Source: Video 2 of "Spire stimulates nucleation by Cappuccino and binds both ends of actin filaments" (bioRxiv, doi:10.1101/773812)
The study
The authors work with purified proteins, not cells. Spire (Spir) and Cappuccino (Capu, a formin) are two actin nucleators needed to build the actin mesh of the fly oocyte. The N-terminal half of Spir (SpirNT) is fixed to beads, the C-terminal half of Capu (CapuCT) is added, and actin is filmed by TIRF microscopy on a coverslip.

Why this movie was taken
It uses a low actin concentration so that single filaments can be followed around beads carrying both proteins. Streptavidin beads 100 nm across carry SpirNT-biotin and were incubated with GFP-CapuCT (green). Actin is 600 nM, 20% labelled with Oregon Green (shown in magenta). No profilin is listed. There is one panel, after an opening text card. The printed clock, apparently minutes:seconds, reads 02:07 in the last usable frame; the starting time and frame interval are not known. Scale bar 5 µm.

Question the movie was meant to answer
How do actin filaments behave at and around these beads over time?

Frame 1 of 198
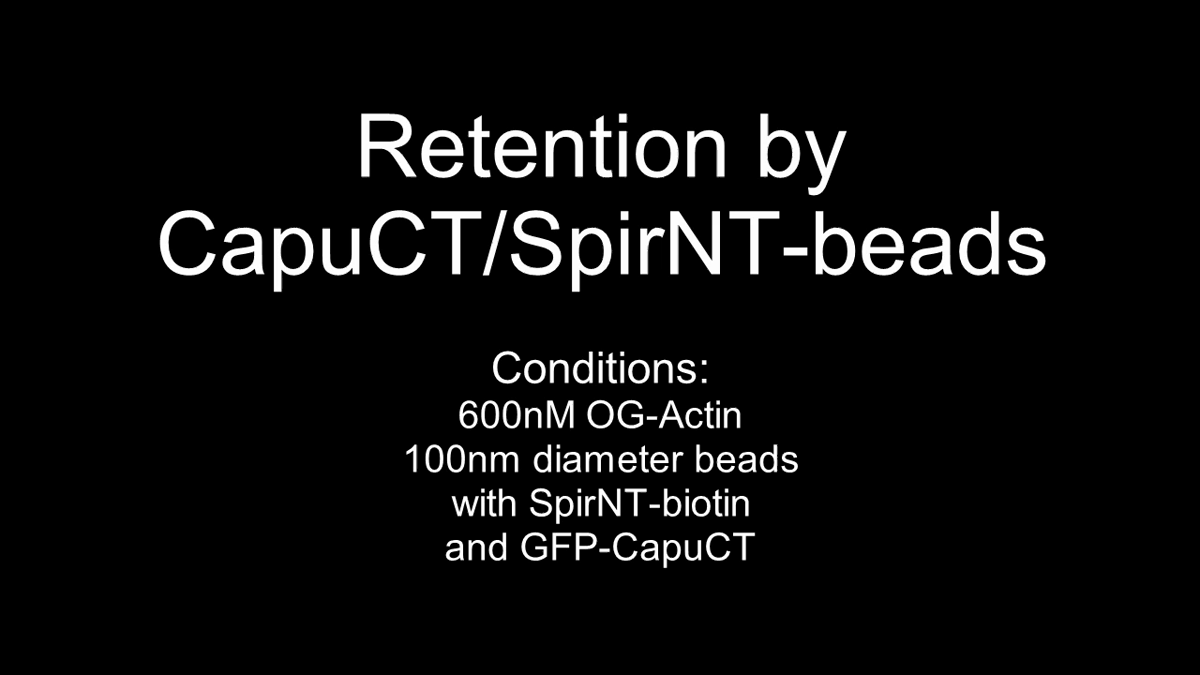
The system is a minimal actin-assembly machine built from purified proteins. SpirNT, tethered to each 100 nm bead, carries a KIND domain and four actin-binding WH2 domains. In other work, the WH2 repeats gather actin monomers into a nucleus, and KIND binds the tail of Capu. CapuCT contains the FH1, FH2 and tail regions, and its FH2 dimer can nucleate filaments and ride on a growing barbed end. Together the two proteins nucleate better than either alone, which is thought to be how they build the oocyte's actin mesh.

At 600 nM, actin is well above the barbed-end critical concentration but close to that of the pointed end, so growth should come almost entirely from barbed ends, with little spontaneous nucleation. Without profilin, Capu's FH1 domain cannot deliver profilin-actin, so fast formin elongation is not expected.

The experiment asks which part of a filament a bead holds, and for how long. A held barbed end would add subunits at the bead and push the filament outward; a held pointed end or side would leave a free tip growing away from it.

This frame is only a text card giving the conditions. It shows no beads or filaments, so the starting state is unknown, and "retention" is the authors' label, still to be tested.

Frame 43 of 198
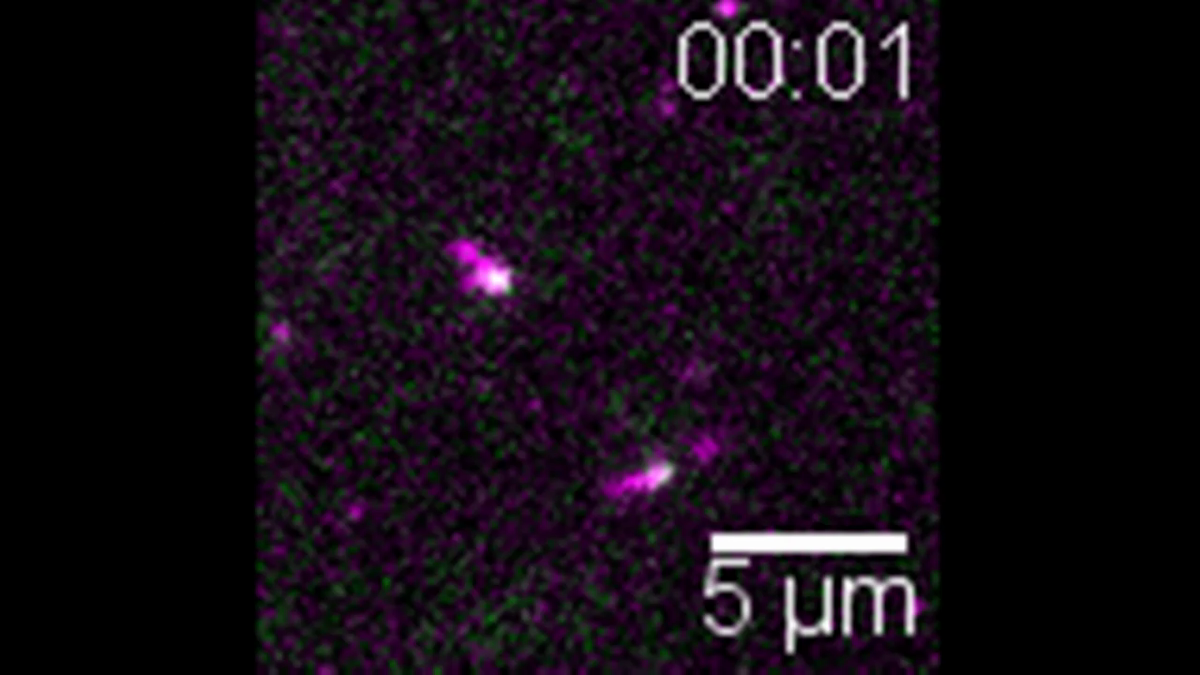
Short actin filaments are already attached to two beads when imaging begins. Actin extends from each GFP-CapuCT spot mostly to one side, in a stub about 1 to 2 µm long including blur, and the upper bead may carry a second, shorter one. CapuCT sits at one end of the actin rather than along it, which suggests that the beads hold filaments near an end. Actin away from the hubs gives almost no GFP signal, so the hub spots report CapuCT rather than Oregon Green spilling over, although GFP may in turn brighten the actin signal at the hub.

At 600 nM, a free barbed end should add roughly 15 nm per second by published rate constants, so a micron would take about a minute. These filaments therefore probably began before the clock did, whether nucleated on the bead or captured from solution.

A single frame cannot show which end is held. A dim actin patch beside the lower bead, and scattered specks, lack clear CapuCT and may be unattached filaments or small actin clusters.

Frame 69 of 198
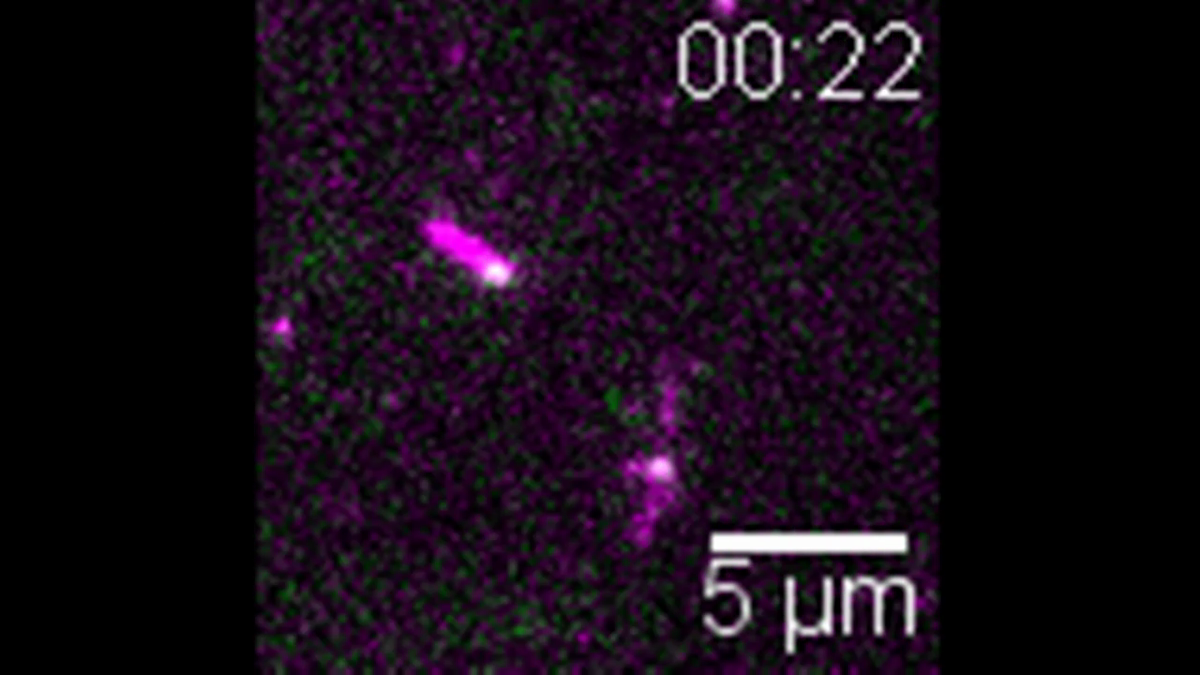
Both beads keep hold of several filaments whose far ends swing freely in solution. At the lower bead, actin points in a different direction every few seconds. It already extends on opposite sides of the hub by 00:06, and three arms can be told apart by 00:09, while the CapuCT spot barely moves. Filaments this short are stiff compared with actin's roughly 10 µm persistence length, so they pivot like rods on a flexible attachment, probably driven by thermal motion. The dim patch I called possibly unattached is better read as part of a bead-held filament whose other segments sit outside the thin TIRF layer.

At the upper bead, two arms are distinct from about 00:11 to 00:19. By 00:22 a single brighter rod remains, probably because they swung into alignment, though one may have left while the other settled flat. Reach there rises from about 1.8 to 2.5 µm, consistent with elongation, but tilt makes a rate unreliable. Which end is held cannot be told yet: subunits could be joining at the bead or at the free tips.

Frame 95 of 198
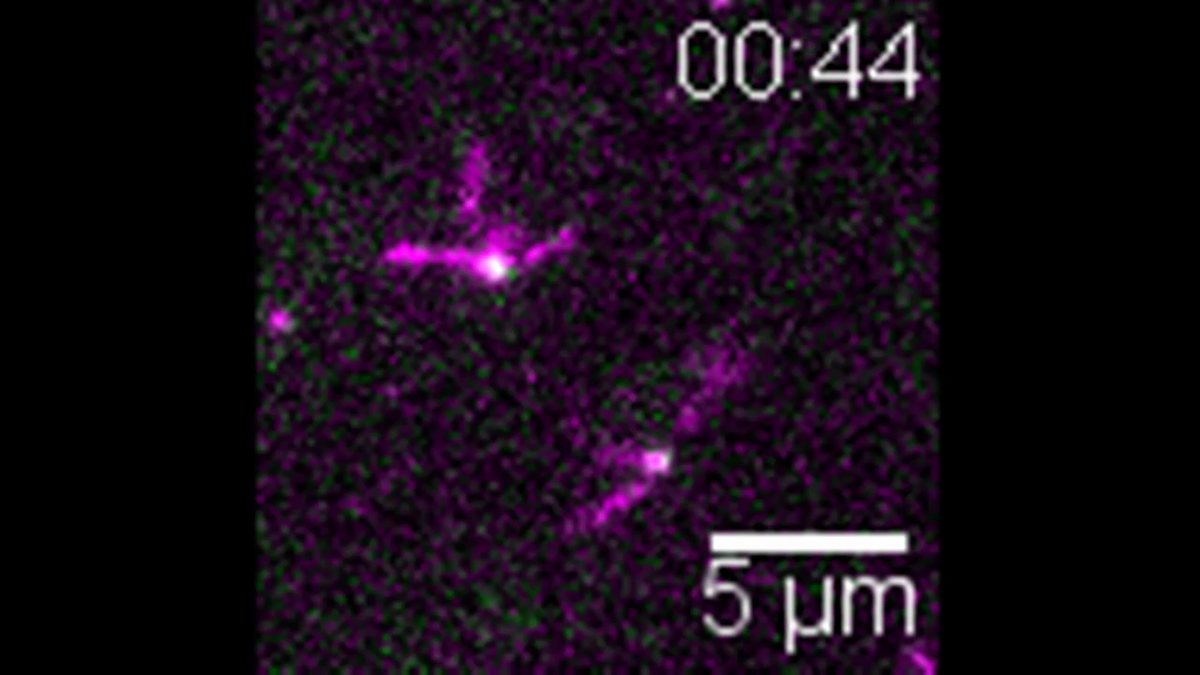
Filaments are lengthening while the beads hold on to them. At each bead, the visible reach of the longest arms rises by about 0.8 µm or slightly more over these 22 seconds, roughly 40 nm per second. That is two to three times the free barbed-end estimate, though tilt and blur make a rate over so short a time uncertain. Pointed ends could hardly grow this way at 600 nM, so barbed ends are probably adding subunits.

The upper bead's single rod splits again by 00:26, supporting alignment rather than filament loss. A right-hand arm a little over 1 µm long appears on its empty side by about 00:29 and reaches about 2.2 µm by 00:44. It may be newly formed, or an existing short filament that swung round. At least three arms show there at 00:34 and 00:39.

CapuCT remains at the hub, with none evident on the outer tips, although single dimers could be too dim to see. Without profilin, formin-bound ends usually grow no faster than free ones, which hints at growth from free tips, but these arms are still too short to follow a lasting mark along them.

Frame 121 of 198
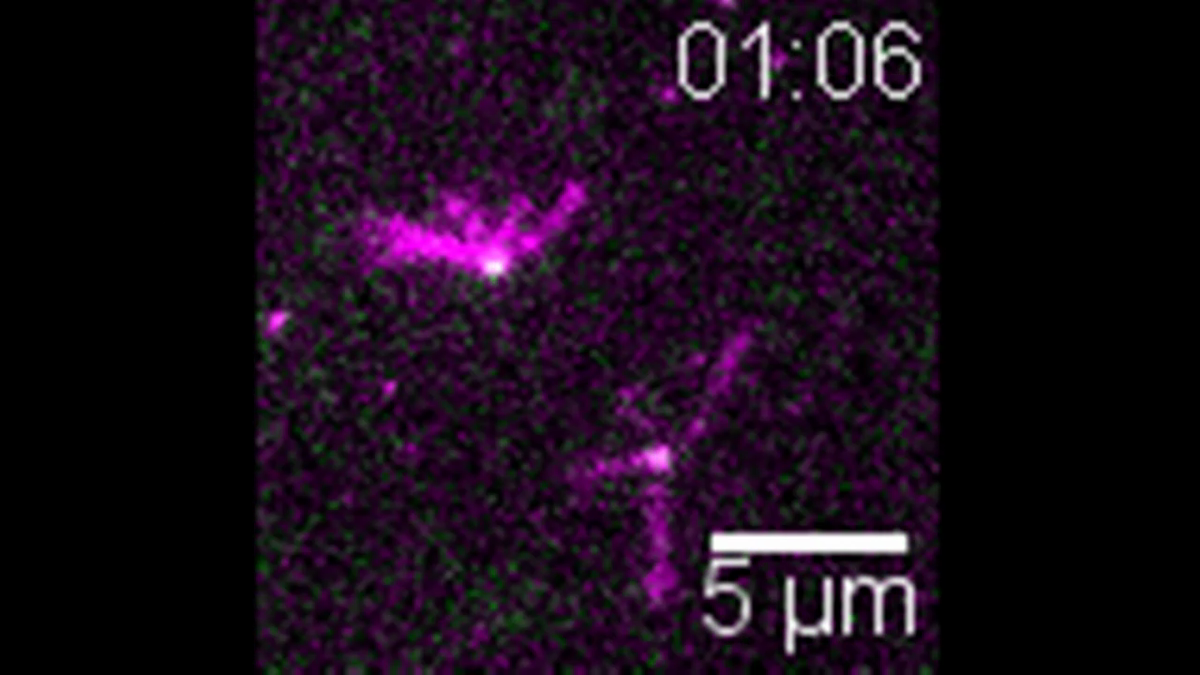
Both beads keep their filaments through another 22 seconds of growth, so each attachment outlasts many large swings. At the lower bead, three arms can be followed almost throughout. The longest swings roughly 80 to 90° within five seconds around 01:00 yet stays joined to the hub, and a dim patch at 01:06 may be a fourth filament or blur. The upper bead shows at least four arms at 00:52 and 00:57. They overlap too much to tell new nucleation from older filaments swinging into the TIRF layer, or one filament blurred by motion.

The upper bead's right-hand arm lengthens from about 2.2 to 3.1 µm and the lower bead's downward arm from about 3.0 to 3.8 µm, both near 40 nm per second, so barbed-end addition continues at the earlier pace. CapuCT stays at the hub, which does not by itself tell which end is growing.

Other filaments appear briefly at the field's edges around 00:54 to 00:57 and are gone by 01:06. They may be drifting free, or held by beads out of view.

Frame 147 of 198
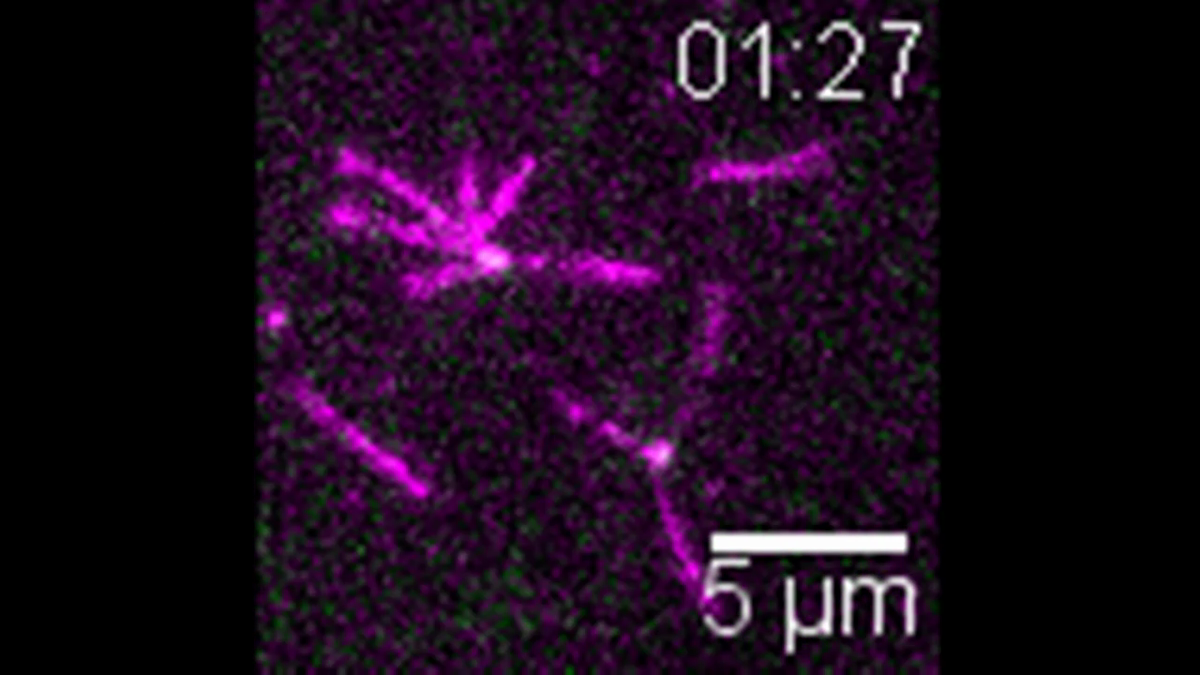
Both beads go on holding growing filaments, and the subunits are being added at the far tips. The upper bead's right-hand arm lengthens from about 3.1 to 4.2 µm, yet its uneven labelling, a dim stretch near 1.6 µm and a bright one beginning near 2.3 µm, stays at fixed distances from the hub while the arm swings. Insertion at the bead would have carried those marks outward. Since only barbed ends grow well at 600 nM, the barbed end of this filament probably faces outward and the bead holds it at or near its pointed end.

The upper bead shows its actin as an aster of about six arms at 01:27, against four clear ones three seconds earlier. Even the shortest is about 2 µm long, too long to have been nucleated within seconds at these growth rates, about 40 to 50 nm per second. The extra arms were therefore probably overlapping others or outside the TIRF layer, though capture of preformed filaments or motion blur cannot be excluded. Four arms at 01:15 likewise support a fourth filament on the lower bead.

Similarly long filaments appear nearby without visible CapuCT. One between 01:24 and 01:27 lies too far from either bead to be an arm, so it is probably free in solution.

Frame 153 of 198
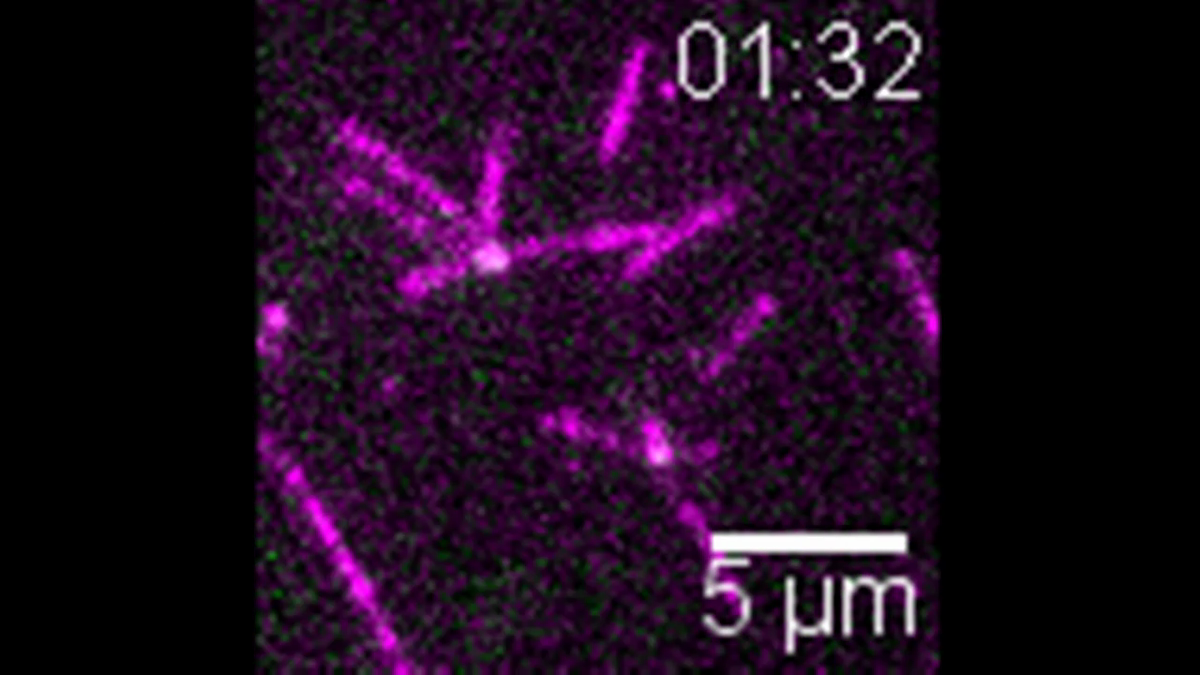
The upper bead keeps its core arms while filaments move through the nearby solution, some approaching without lasting attachment. At 01:30 a rod about 3 µm long lies beside its arms, clear of the CapuCT hub; by 01:32 one filament crosses an arm near its tip and another lies well apart. These are probably free filaments, made by unbound CapuCT, released from beads or grown spontaneously.

A strand about 7 µm long seems to join the upper bead at 01:29 and is gone by 01:32. Growth near 45 nm per second adds only about 0.2 µm in five seconds, so it was probably a free filament overlapping a short arm, although brief capture or entry into the TIRF layer remains possible. My count of six arms at 01:27 could likewise include a passing filament.

At the lower bead, the longest arm, about 4.5 µm and pointing up and right, still reaches toward the hub at 01:30. At 01:32 only its outer part shows and its base is dark. Its base has faded before and returned, so tilt could explain this, but so could release. A short new stub, a little over 1 µm long, is visible on that side of the hub.

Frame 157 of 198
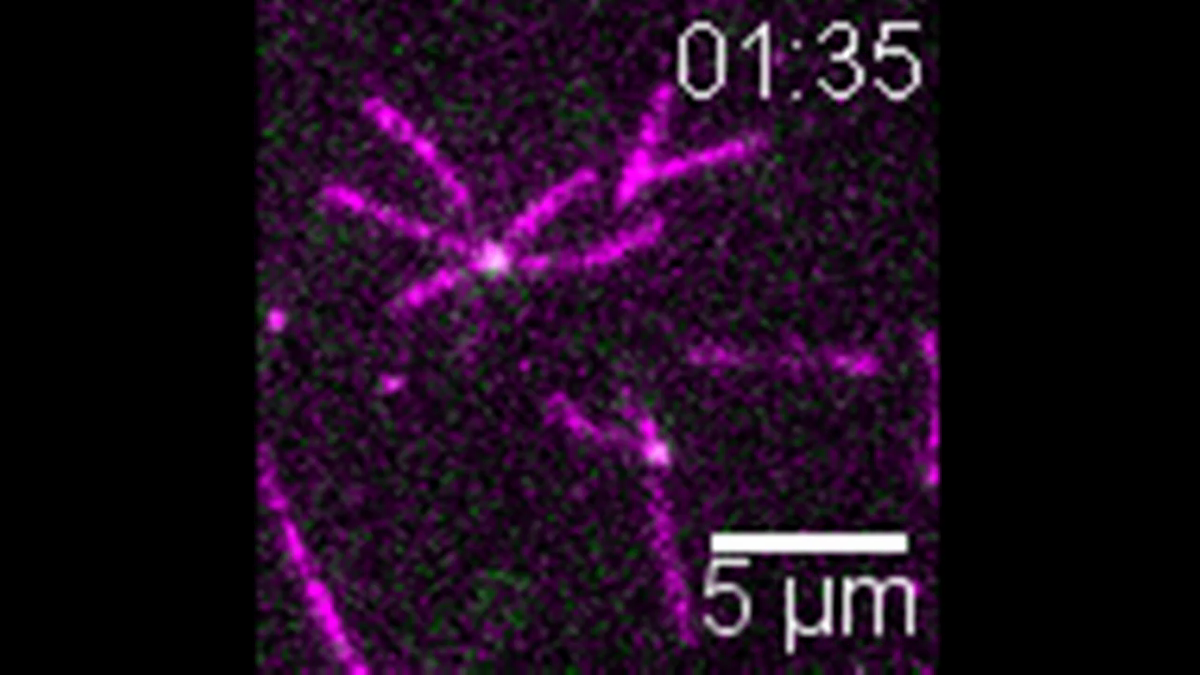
The lower bead has probably let go of its longest filament. By 01:34 a filament about 4.5 µm long lies with its near end almost 2 µm from the hub, at the tip of a short stub, and by 01:35 that end is nearly 3 µm away. It matches the missing upper-right arm in length and in its dim labelling; other free filaments in the field are clearly brighter. Release therefore fits better than a passing stranger. The left and downward arms and the short stub stay, so one attachment failed while its neighbours on the same bead held.

The upper bead retains its own filaments while others touch and move on. Its five arms can be matched from 01:32 to 01:35 as they pivot, which favours five bound filaments and suggests the sixth at 01:27 was a passer-by. The filament that crossed an arm tip at 01:32 probably lies clear of it at 01:34, then meets another free filament in a V. With no Arp2/3 listed, overlap explains this better than branching.

The upper bead's right-hand arm and a free filament visibly curve, as thermal bending predicts for filaments of several micrometres. CapuCT stays at both hubs.

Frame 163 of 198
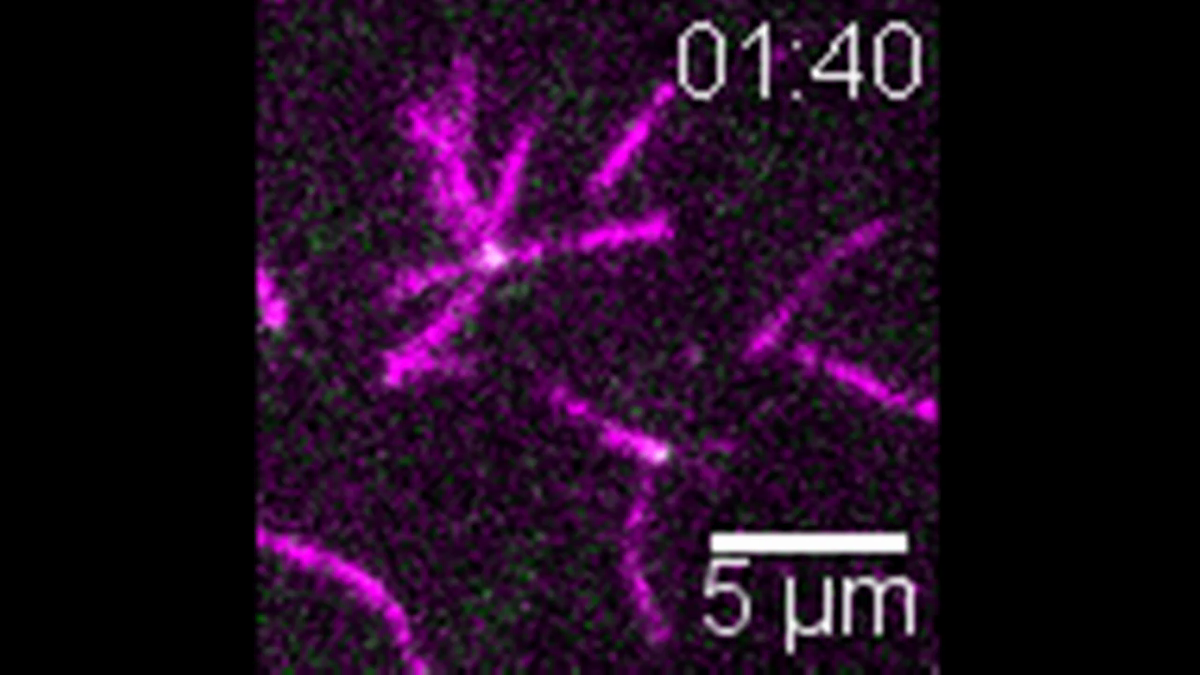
The upper bead grips its filaments firmly at the hub but lets them pivot. Its arms sweep through tens of degrees in a second or two, and none is clearly lost. By 01:39 two arms lie nearly side by side, then separate by 01:40 into a short arm and one about 4 µm long, the latter probably a left-hand filament that swung down.

Six tips now seem to radiate from this bead, which weakens my reading of the sixth arm at 01:27 as a passer-by. The upper-left pair could still be one filament blurred by motion, or include the free filament that met an arm tip at 01:37. The V of free filaments opens by 01:37, supporting overlap rather than branching.

The dim filament that left the lower bead keeps drifting and rotating as a rod of about 4 to 4.5 µm, several micrometres away, and by 01:40 its end meets another free filament. It does not swing back to the hub, which supports release over tilt. The lower bead keeps its left arm and its curving downward arm, with only a short, faint third arm on the side the long one left.

The long filament near the field's edge bends strongly, as thermal forces allow at this length. CapuCT stays at both hubs, and five seconds is too short to measure growth.

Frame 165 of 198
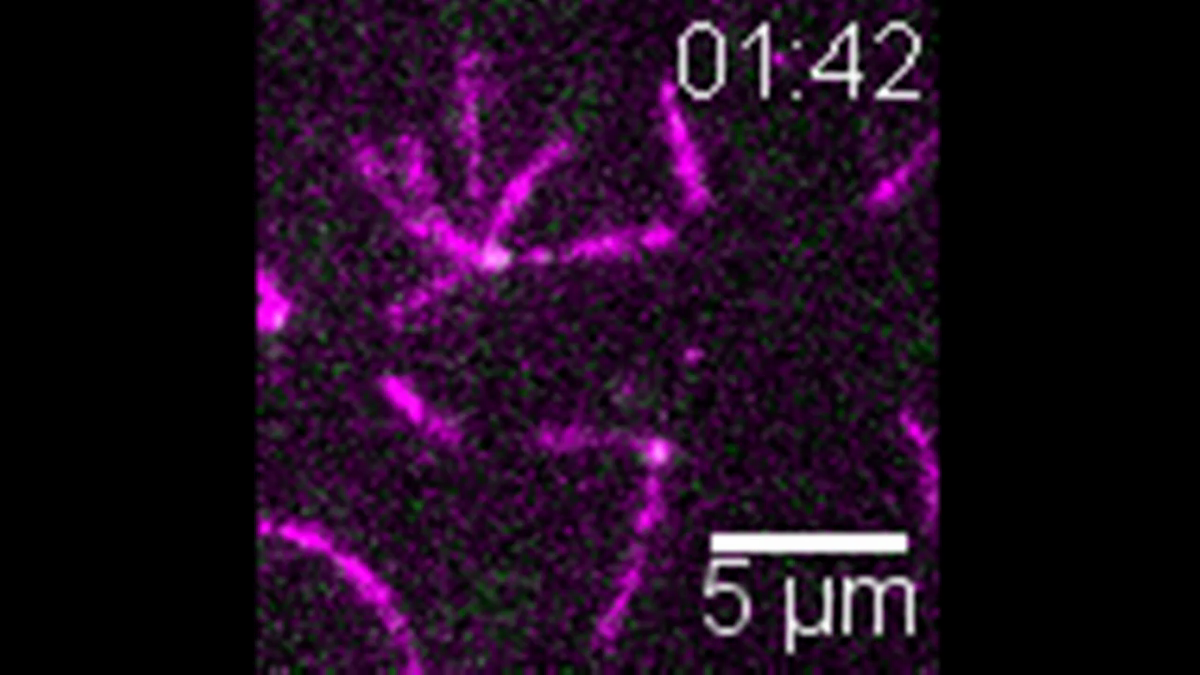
The upper bead either keeps all its filaments through this two-second step or loses one, and retention fits better. The long lower-left arm of 01:40 is missing at 01:42, and a separate rod about 2.5 µm long lies roughly 4 µm from the hub. That rod starts almost where the arm's tip was, and the faint spur there at 01:40 was probably this free filament crossing the tip. Release followed by drift remains possible, because the arm's path between the two times is not recorded.

Six tips can still be counted around the bead if the dim upper one, whose base is not visible, belongs to it. The upper-left bundle spreads apart, favouring several overlapping filaments over one blurred filament.

At the lower bead, the left and lower arms pivot and flex without leaving, while its faint, short right-hand arm disappears, through tilt or loss. The filament it released is no longer in view nearby. The free filaments move several micrometres, whereas the CapuCT hubs barely shift. Two seconds are too short to measure growth.

